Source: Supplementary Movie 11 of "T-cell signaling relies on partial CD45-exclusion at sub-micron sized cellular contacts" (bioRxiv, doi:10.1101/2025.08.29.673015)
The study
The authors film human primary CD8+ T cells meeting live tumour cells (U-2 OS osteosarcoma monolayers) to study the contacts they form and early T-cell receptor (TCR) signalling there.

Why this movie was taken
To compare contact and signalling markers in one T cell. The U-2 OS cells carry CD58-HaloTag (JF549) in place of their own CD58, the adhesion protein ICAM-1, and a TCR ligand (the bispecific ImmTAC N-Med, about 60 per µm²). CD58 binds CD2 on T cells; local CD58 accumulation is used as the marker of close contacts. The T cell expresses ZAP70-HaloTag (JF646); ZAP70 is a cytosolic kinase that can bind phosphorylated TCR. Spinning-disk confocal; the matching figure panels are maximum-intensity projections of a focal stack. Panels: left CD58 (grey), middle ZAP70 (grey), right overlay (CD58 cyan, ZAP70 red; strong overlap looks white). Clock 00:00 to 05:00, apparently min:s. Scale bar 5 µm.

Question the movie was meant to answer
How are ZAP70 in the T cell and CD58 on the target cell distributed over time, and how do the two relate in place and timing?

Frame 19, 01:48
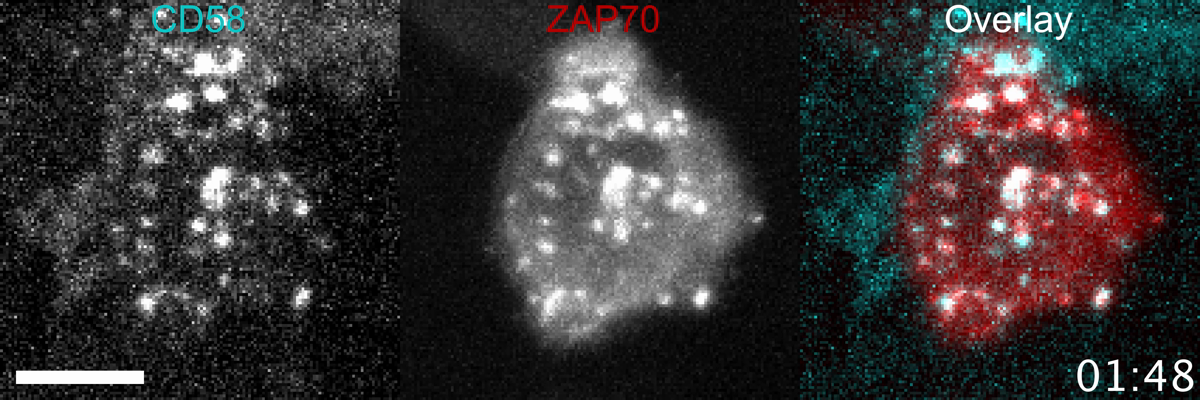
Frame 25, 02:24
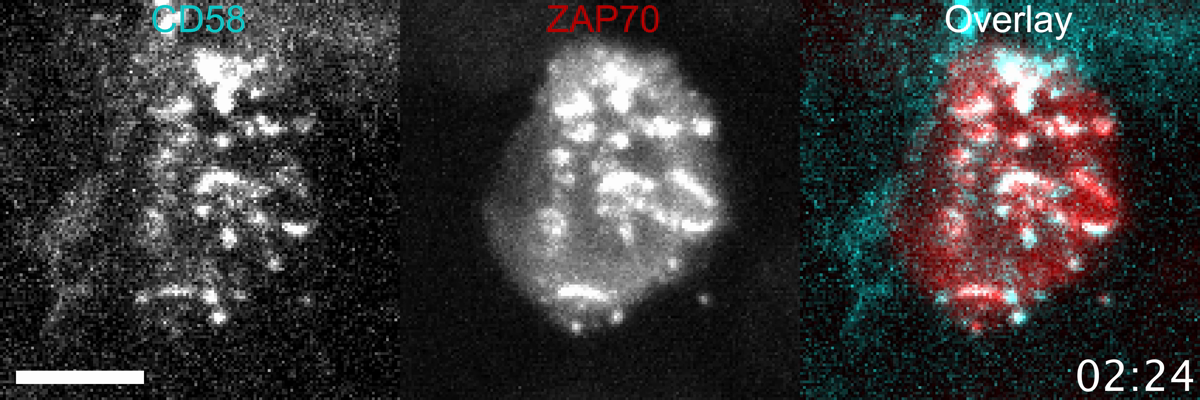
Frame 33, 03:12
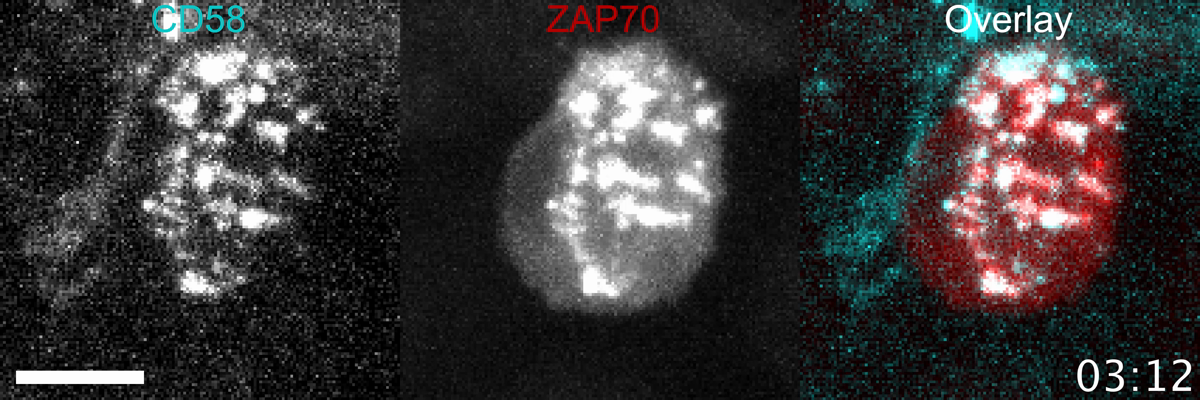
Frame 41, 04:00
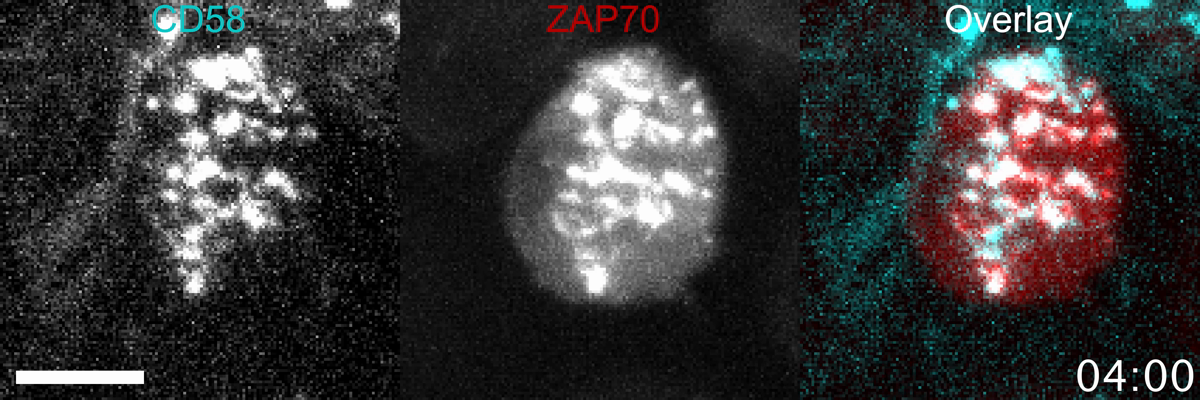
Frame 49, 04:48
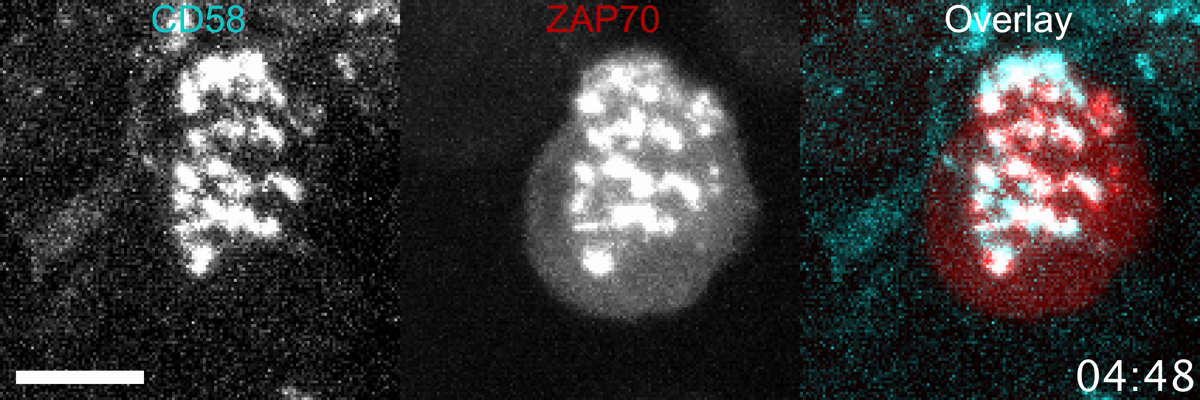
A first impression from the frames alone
CD58-rich leading rim stays ZAP70-poor for nearly four minutes. The frames show abundant CD58 at the front rim from 01:12 to 05:00. ZAP70 there is only modest, although bright ZAP70 forms within about 1–2 µm behind the rim. A simple recruitment delay of 12–24 s cannot explain a state this long. Inferred alternatives are scarce TCR ligand at the rim, exclusion or inward transport of triggered TCR, CD2–CD58 contact without triggering, or tumour CD58 that was bright there without any contact.

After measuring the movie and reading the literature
T cell's front edge gains ZAP70 late, weakly
In one T cell, adhesion patches at the front edge start out poor in the signalling kinase ZAP70, but after about two minutes 31 of 33 patch measurements show it raised above the local level; the edge stays weaker than contacts further in, for reasons this movie cannot separate.

What is missing comes first. Only one cell can be tested, both channels are clipped, and TCR, ligand and membrane were not imaged at this rim, so the cause of any difference is untested.

The first reader saw a CD58-rich front rim that stays ZAP70-poor from 01:12 to 05:00. The start is real; the persistence is not borne out where it can be scored.

At 72-131 s, strong CD58 spots within 1 µm of the front edge carry only 1.31 times the ZAP70 of CD58-poor areas at equal depth, with 6 of 12 below 1.3; spots 1-2 µm behind carry 2.01. Tumour CD58 that was bright beforehand is not the reason, since scored spots exceed the pre-contact map by more than 80 grey levels.

The rim then catches up in part. From 132 s, 31 of 33 strong front spot-observations are above 1.3. A fixed patch climbs to 224 by 120 s, and edge ZAP70 rises with local contact age.

A looser test disagreed: it found 11 of 21 rim spots unenriched at 132-215 s. It included spots outside the T-cell outline and weak ones. Those outside cannot be assigned to contact or to bare tumour membrane, so a very thin ZAP70-free margin is not excluded.

A weaker strip under 1 µm wide does remain: 1.80 at the front against 2.54 on other rims (n=8) late in the movie. The fixed patch also loses ZAP70 later, and the bright share of the front falls to 53%. These points speak for some inward segregation. Against a large effect, CD58 leads ZAP70 by only 0-0.2 µm.

The best explanation, inferred, is late contacts at an advancing front on a CD58-richer tumour cell, made more striking by clipped display. ZAP70 follows CD58 later at the front than inside in 12 of 12 threshold pairs, but the absolute front lag is zero or negative in 6 of 12, so no lag length is claimed. Movie 10's ligand-poor CD58 puncta are a weak parallel, being dim.

The source paper already says contacts precede ZAP70 and that recruitment varies among contacts; I found nothing on the rim. Yi et al. report almost no ZAP70 lag in early microclusters and about 27 s in late ones. A CD2-CD58 corolla is known. What is new is small.

Fig. 4c labels the same images 1.5 times later than the movie clock, so durations are uncertain. Unclipped stacks with ligand and TCR, on targets of even CD58, would settle the strip.

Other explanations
(a) Lasting ZAP70-poor CD2-CD58 contact at the rim (original reading). For: 6 of 12 strong spots low at 72-131 s; 11 of 21 spots low at 132-215 s in the looser test. Against: 2 of 33 strong spots low after 132 s. 10%, mainly because peaks outside the outline cannot be scored.

(b) Mild segregation: triggered TCR or ligand moves inward, leaving CD2-CD58 outside. For: persistent front deficit against other rims (1.80 vs 2.54), plateau, falling ZAP70 in the fixed patch, ligand-poor puncta in Movie 10 (weak). Against: boundary offset only 0-0.2 µm; no TCR or ligand imaged here. 25%, may coexist.

(c) Less TCR ligand on the front tumour cell: unlabelled, untested, about 10%.

(d) Tumour CD58 bright without contact. Against, for scored spots: >80 above the pre-contact map. Possible for the 20 excluded outside peaks.

(e) Channel misregistration: agrees within 2 px across three regions. 2%.

(f) Clipping or display alone: contributes but the early ZAP70-poor spots are real in the grey panel.

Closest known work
Nearest opened: PMC6336795, Yi et al. 2019 (passages). ZAP70 joins TCR microclusters with little or no lag in the earliest clusters and about 27 s (20-40 s) in late ones; microclusters continue to form at the spreading periphery. Same in kind: later structures lag more. Differs: TCR reference not CD58, Jurkat cells on anti-CD3 glass at 21 °C. Left as new: only a descriptive case on a live tumour cell, one front, with a weaker outer strip of unknown cause.

Source preprint 10.1101/2025.08.29.673015 (passages): same cell; contacts precede ZAP70 and recruitment varies; not mapped to the rim.

PMC11331042 (passages): describes the CD2-CD58 corolla in the distal synapse, said to boost TCR-proximal signalling. Same: outer CD58-rich zone. Differs: bilayers, mature synapse, no ZAP70 map in passages read.

PMC11969063 (passages): close contacts accumulate pMHC and recruit ZAP70 on bilayers.

PMC10036606: search opening only, not opened. The original corolla paper (Demetriou 2020) is recalled from memory and was not found; a lead only.

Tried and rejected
Whole-front depth profile: confounded by thinness. Local-ring enrichment: mixes spots outside the outline and weak spots, and the ring spans the edge gradient; it disagreed with the area test at 132-215 s, so it was replaced by the strict depth-matched test. Both are reported. Single-threshold lag replaced by 12 threshold pairs, which leave the absolute lag unproven. The 'outside outline 0.00' result in a check covers a narrower window (x 180-290, strong pixels) and does not cover the outside peaks counted in a check. In a check the depth-matched ratio for some deep inner spots is undefined for lack of CD58-poor pixels, so no inner ratio at 132-215 s is quoted. Right, left and bottom boundary offsets not used: ZAP70 can be bright beyond CD58 for other reasons. Label-covered top rows excluded. Positive control: the same tests find bright ZAP70 at inner and 1-2 µm contacts.

